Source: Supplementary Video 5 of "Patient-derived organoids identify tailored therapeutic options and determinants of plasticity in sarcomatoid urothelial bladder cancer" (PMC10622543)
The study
The authors grow organoids from the tumour of a patient with sarcomatoid urothelial bladder cancer (the line SarBC-01), compare them with organoids from conventional urothelial carcinoma, and test drugs on them, including glucocorticoids.

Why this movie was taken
It is the vehicle control (DMSO, 1% in the methods) for the glucocorticoid part of an in vitro invasion assay; a companion movie shows dexamethasone. Single SarBC-01 cells (1000 per well) were plated in low-adherence U-bottom wells with DMSO. After 5 days, when a spheroid had formed, about 70% of the medium was replaced with Matrigel (day 0 of monitoring), and the well was imaged in an Incucyte live-cell system for the next 5 days. Single panel, bright field, greyscale, no fluorescent marker. The dark object at the centre is the spheroid. No clock or scale bar is printed; the frame interval and the exact span of the file are not stated.

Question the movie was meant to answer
How do the area and outline of a vehicle-treated spheroid behave over time in Matrigel?

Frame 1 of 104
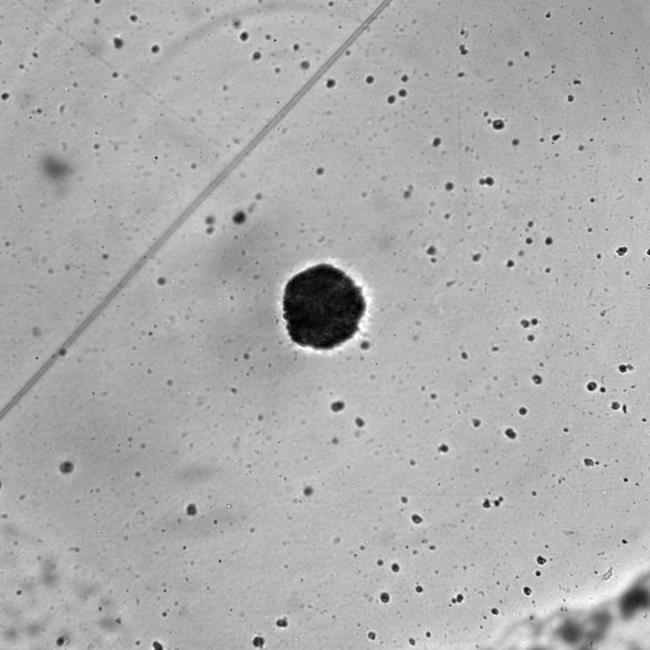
The SarBC-01 cells have packed themselves into one compact spheroid and, at this first time point, show no sign of invading. In a low-adherence U-bottom well the cells cannot grip the plastic, so over five days they adhered to one another and pulled together, probably through cell-cell adhesions and actomyosin tension at the surface. The spheroid is too thick and dense to transmit much light, and its nearly round outline, with only shallow cell-sized bumps, fits cohesive tissue under tension. No strands or spindle-shaped cells extend from it; the bright rim is probably mostly an optical halo.

The small round bodies scattered around it are probably cells that never joined, dead cells and debris; bright field cannot tell which are alive.

Matrigel, rich in laminin and collagen IV, now gives the outer cells a matrix to bind through integrins. Sarcomatoid carcinomas have mesenchymal features, and in other tumour spheroids such cells invade by extending actin-driven protrusions, pulling on the matrix and often digesting it with proteases. This DMSO well tests what the cells do without added glucocorticoid. Invasion should roughen the outline and spread the area, whereas proliferation alone should enlarge the spheroid with a smoother edge.

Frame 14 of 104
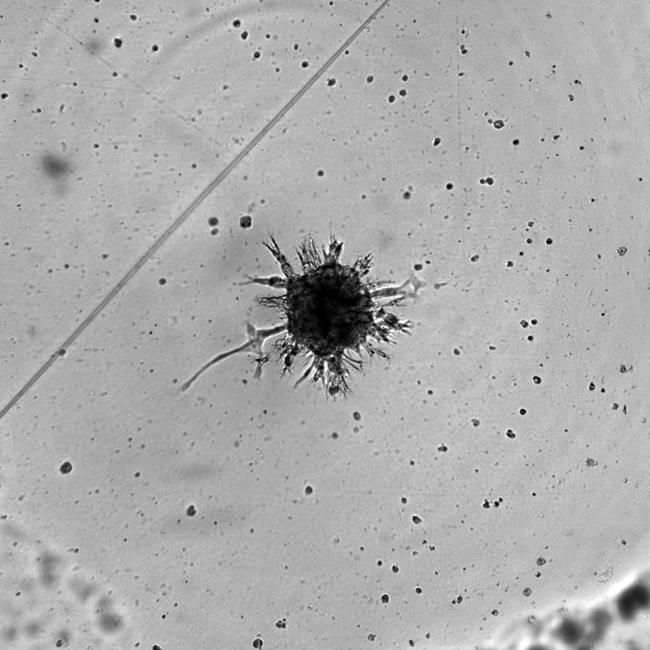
The SarBC-01 spheroid has begun to invade the Matrigel, and its outer cells are pulling on the gel as they go. A few fine spikes appear first on one flank. Short protrusions then form around most of the edge and lengthen into tapered, branching strands. Meanwhile the dense core enlarges only slightly, so outward migration, not proliferation, explains most of the spread.

Round bodies near the spheroid shift toward it from several sides while distant ones barely move. This suggests the protrusions grip the matrix, probably through integrins, and actomyosin contraction drags it inward. Whether proteases also open paths cannot be seen.

One smoother, slender process runs ahead, forking and then extending more than a core diameter. It is probably an elongated leader cell or a short chain still attached to the core. Some thicker strands probably contain whole cell bodies, but nuclei are not resolved. This rapid start, without added glucocorticoid, fits the mesenchymal character of the tumour.

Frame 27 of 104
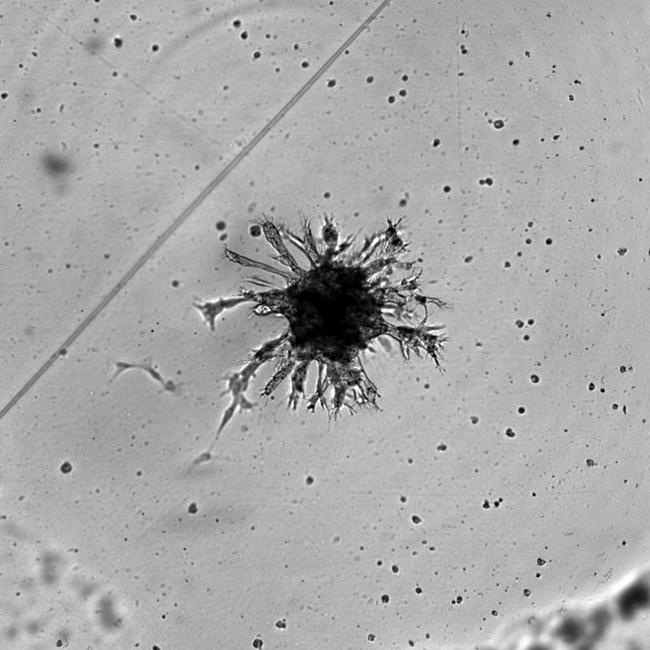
The SarBC-01 spheroid is moving from short protrusions to strand-like invasion, and the first cells have broken away. The long process noted earlier was, as suspected, led by migrating cells. Their bodies move outward trailing an ever thinner tether; by now the link is no longer visible, leaving a bent chain of probably two or three cells alone in the gel. Midway, one body draws in to a compact ball for a single frame, after which two bodies sit side by side, so a division during the escape is possible. Probably the rear adhesions gave way under traction, a mesenchymal mode of escape. A second strand from the same flank lengthens with a spindle-shaped cell at its front, so these cells leave both in strands and as small free groups.

Around the rest of the rim, strands lengthen and thicken, probably as more cells follow the leaders, and their tips split into fine spikes. One smooth strand extends, shortens, then sprouts a forked tip, suggesting cycles of protrusion, grip and retraction.

Nearby round bodies still drift inward, so the cells keep pulling on the matrix. The core grows only modestly and becomes angular where strands root, while the whole invaded outline grows by roughly 70%, again favouring migration over proliferation as the main cause of spread.

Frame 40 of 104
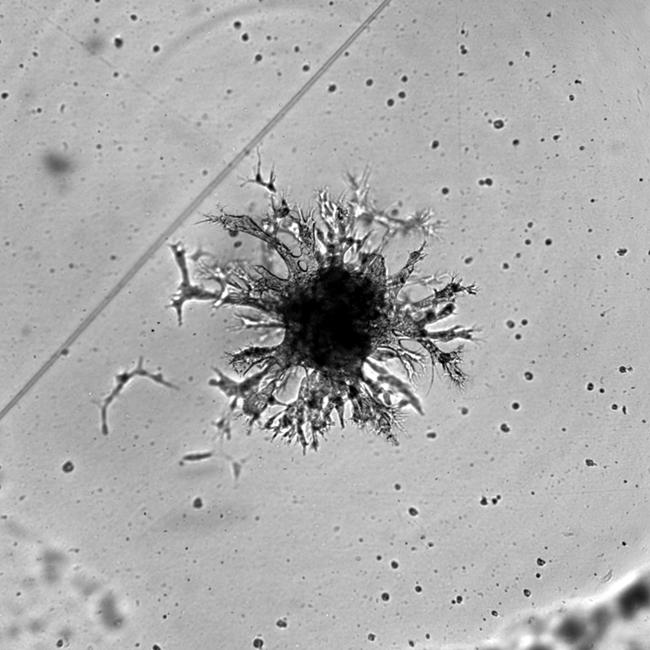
The SarBC-01 cells that left the spheroid are now not only migrating but very probably dividing. The earlier escapees pull in their processes until, for about one frame, the chain is a row of round balls; at least two bodies then give way to two smaller, closely linked ones of about the size expected for daughters. The chain afterwards respreads with roughly five bodies and new branches. In collagen, some tumour cells round up fully to divide and others stay elongated (PMC4872764); without visible nuclei, simple contraction and respreading cannot be fully excluded.

The long strand noted earlier thins and breaks at nearly the same time. Its inner cell rounds up on a thread and is drawn back to the rim. Its outer cell is left free, then resolves into two bodies, which a new, faint process from the rim already touches. Another branched pair has moved ahead of a strand on the opposite flank and is barely attached, if at all.

A second leader retracts its fork into a compact body, advances, then extends two long arms, as in a contraction-protrusion cycle.

Elsewhere, strands widen and merge at their bases into a fringe with gaps, probably as followers use opened paths. Blurred strands show that invasion also leaves the focal plane. Nearby round bodies still drift inward, so traction persists, while the core enlarges modestly.

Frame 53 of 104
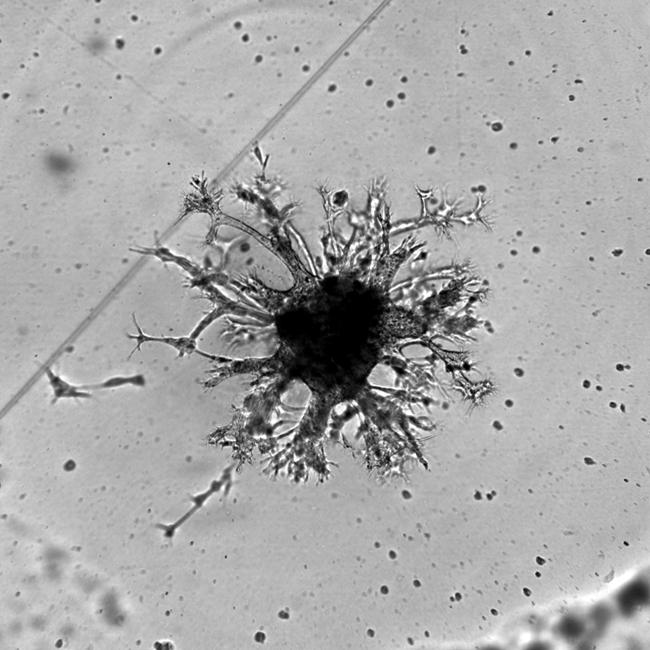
The SarBC-01 invasive front is turning from separate strands into a connected network, and cell detachment proves partly reversible. The two freed bodies form a curved chain, join the process from the rim, and stretch outward with it, running into one of the round bodies in the gel, which then travels with the chain. The outer pair on the opposite flank is caught up by its strand, then pushes ahead again. The two-armed leader sends out several thin arms: one bridges to a neighbouring strand and closes a loop, and another briefly meets the tip of the escapee chain before they part. Such contacts suggest that these mesenchymal-like cells still adhere to one another, though the molecules are unknown.

Late in the interval, bodies in both the rejoined chain and the escapee chain round up together and respread, about fourteen frames after the previous round. A repeated, partly synchronous division cycle among related cells is the likely reading. The escapees end as two groups joined by a thin link, the front one farther out.

Strand bases thicken, probably with followers, and smooth, concave edges between them suggest tension. Round bodies shift inward from somewhat farther away than before, so traction is spreading. The core becomes lobed and its opaque area grows by about a quarter, but the fringe advances far more, so migration still dominates.

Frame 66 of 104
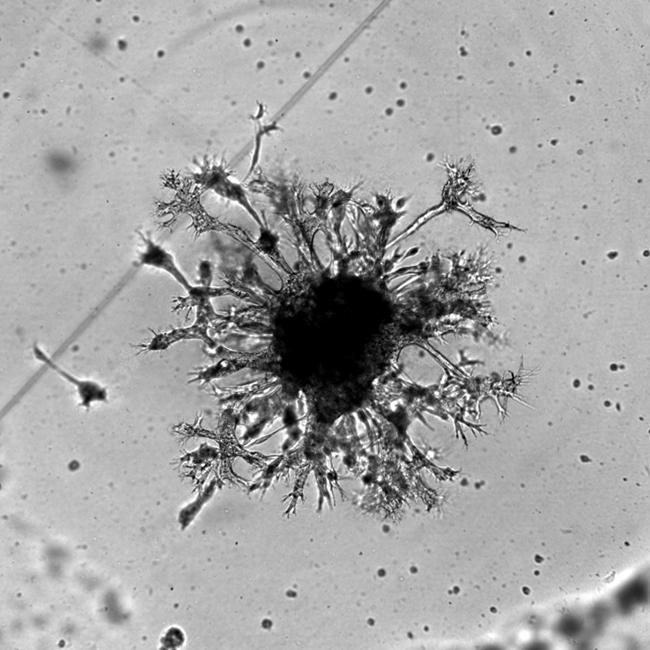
The SarBC-01 front is still advancing, but its outposts are remodelling rather than all moving outward. The escapee groups draw together into one dense clump while keeping a single long, spiky-tipped process pointed away from the spheroid. Because these bodies had multiplied earlier, the clump is probably a small cluster of cells pulling together through cell-cell contacts, with one member or process left in front. The chain on the nearby flank likewise shortens into a thick club as the fringe catches up, and its tip rounds up briefly on the way, possibly another division. The outermost pair on the opposite flank stretches into a long, slender, forked process that runs well ahead of its strand.

The loop noted earlier does not stay open: new strands fill it, and the two-armed leader becomes one blunt cord rooted in its thickening neighbour. Several strands now carry dense bodies on thin stalks, probably bunched cells or contracted cell bodies; mitotic rounding is possible but unproven.

Round bodies, including fairly distant ones, keep shifting inward, so traction reaches well into the gel. The core loses its notches and its opaque area grows by about 40%, probably through thickening strand bases, with proliferation also likely to contribute.

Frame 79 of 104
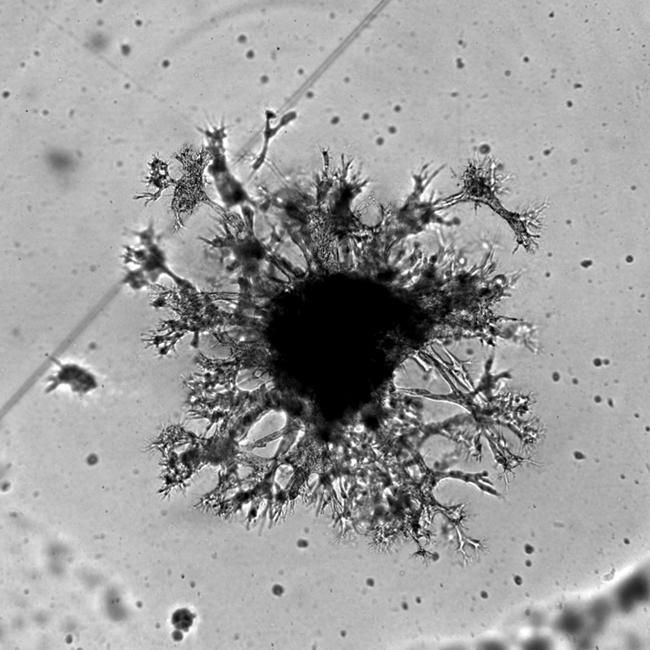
The SarBC-01 front is filling in behind its leaders, so invasion looks increasingly like collective movement of thick cords. On one flank, a dense group, probably followers, moves out along the stalk of a far leader, whose own arm thickens and fans into spikes. On another, parallel cords meet in broad junctions around persistent gaps, while the fringe advances on most sides.

The escapee cluster shows how a small group may travel here: its long process shortens as the clump thickens along it and shifts outward, leaving a compact mass with short leading spikes, several times the size of one rounded cell. This supports protrusion followed by contraction. The club noted earlier is absorbed into the advancing fringe. The slender forked process becomes a small Y-shaped chain of bodies, one of which rounds into a ball for about one frame; a fine thread still ties it to the fringe.

Round bodies, even distant ones, drift inward faster than before, so traction on the gel is growing as more cells engage it. The opaque core enlarges clearly and unevenly, by nearly half in area, drawing out toward its thickest cords. Crowding at strand bases probably contributes, but proliferation can no longer be treated as minor.

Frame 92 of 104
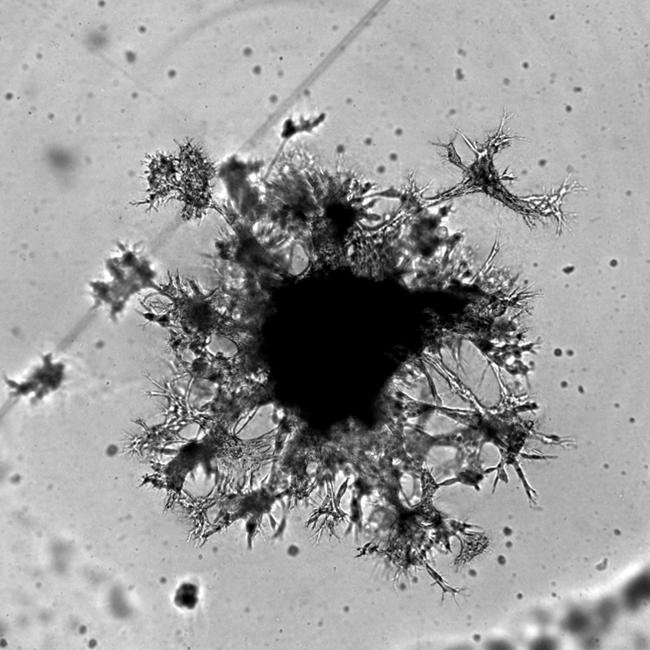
The SarBC-01 front is now both pushing outward and hauling inward, and its leading groups are close to separating. Round bodies on every side shift toward the core, many by one to three of their own widths, so traction on the gel is strong. The free escapee cluster nevertheless advances spikes-first against this drift, which shows active crawling; it also broadens further, as expected if its cells keep dividing or spreading.

One lobed group moves out until only a thin link remains, while the far leader spreads into several branched arms on a long, tight stalk. Beside it, a neighbouring strand draws back into a dense body, and a thick cord on another flank shortens. Grip is therefore probably lost locally, or contraction outweighs protrusion. The Y-shaped group contracts into a dense body with a short arm, hanging on one fine, straight thread to the fringe, so its escape is still incomplete.

The opaque core keeps growing and extends along one broad cord, whose cells have piled up too thickly to transmit light. Proliferation and crowding probably both contribute; bright field cannot separate them.

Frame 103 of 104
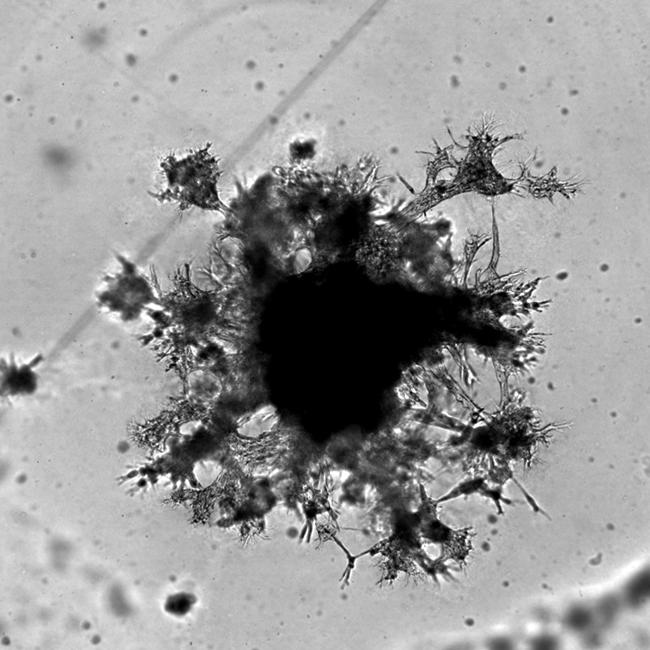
The SarBC-01 invasion is consolidating more than it is spreading: the overall outline hardly grows, and contraction and infilling outweigh net advance along most of the front. On one flank, the threads across a large gap shorten or vanish, and the hub they anchored condenses. The opaque core, by contrast, gains about 40% in area and pushes farther along its broad cord, so cells keep piling up there, whether by movement, division or both.

The leading groups did not separate, as I had expected. The far leader's stalk broadens, probably as followers enter it, and a slender process from the fringe extends until it reaches or nearly reaches the leader. Elsewhere a new forked process bridges two strands. The lobed group compacts but stays linked.

The Y-shaped group rounds up and is drawn toward the fringe, its thread no longer visible. Nearby round bodies also move inward, so gel traction persists, yet the free escapee cluster, now about ten times the projected area of one rounded cell, crawls on until it meets the edge of the field. Without added glucocorticoid, the spheroid thus ends enlarged, irregular and still invasive.

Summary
The SarBC-01 cells start as one compact, nearly round spheroid (frame 1) and become a branched, invasive mass five to six times as wide, tip to tip. If the file covers all five days, a frame is roughly an hour, but no clock confirms this.

By frame 14, rim cells put out spikes and tapered strands. By frame 27 these are long, and spindle-shaped cells lead or leave them. Round bodies in the gel move inward, first only close to the spheroid and, after about frame 53, far from it, so the cells pull on the gel as they advance, probably through integrins and actomyosin.

Around frames 34–38, escaped cells round up and give way to pairs of smaller bodies, very probably dividing. By frames 40–53, followers thicken the strands, neighbours bridge, and some detached cells rejoin. From frames 66–79, cords fill in and core growth becomes conspicuous. By frames 92–103, infilling and contraction outweigh outward spread on most sides, while a free cluster still crawls away. Early spread is mainly migration, but proliferation runs alongside it, and later enlargement probably combines crowding and division. Nuclei, adhesion molecules and proteases are not visible.

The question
The vehicle-treated spheroid expands nearly throughout, and its outline changes from smooth to deeply branched. Its outlined area grows steadily, to about 5 times the start by frame 27, 11 times by frame 53 and 19 times by frame 79, then slows to about 22 times at frame 103. The opaque core grows more slowly at first, reaching roughly two and a half times its starting area by frame 53, then about nine times by frame 103, drawing out along one broad cord.

The movie answers the question clearly for direction and shape, but only roughly for quantity. There is no scale or clock, some strands lie out of focus, and the area depends on whether gaps and detached cells are counted. In the companion dexamethasone well, the spheroid enlarges but stays rounded, with few strands. One well of each, starting from spheroids of different size, cannot show how variable either outcome is.

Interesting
1. Detachment is often reversible: freed cells rejoin strands (frames 34–53), and the Y-shaped group, held by a fine thread, is drawn back (frames 79–103). Residual adhesion or thin tethers could explain this. I am fairly sure of the contacts, less of true separation. Membrane-labelled 3D imaging and cadherin blocking would test it.

2. Invading cells seem to keep dividing. Bodies in the escaped chain round up near frames 35 and 49, and the rejoined strand's tip does so near frame 64, about fourteen frames apart; the first escapees end as a cluster about ten times the area of one rounded cell. Related cells may share a cycle of roughly that length. I am fairly sure of division near frame 35, less of the regular period. Nuclear labelling would test it.

3. Gel traction is long-range, yet the escapee cluster advances against the inward drift. Similar bodies hardly move in the dexamethasone well or around a non-invading UroBC-01 spheroid, which argues against bulk gel settling and links the drift to invasion. In collagen, cutting the tensed matrix reduces invasion (PMC4896628), so the pull might help guide cells here; that is a guess. Embedded beads, matrix imaging and ROCK or myosin inhibition would test it.

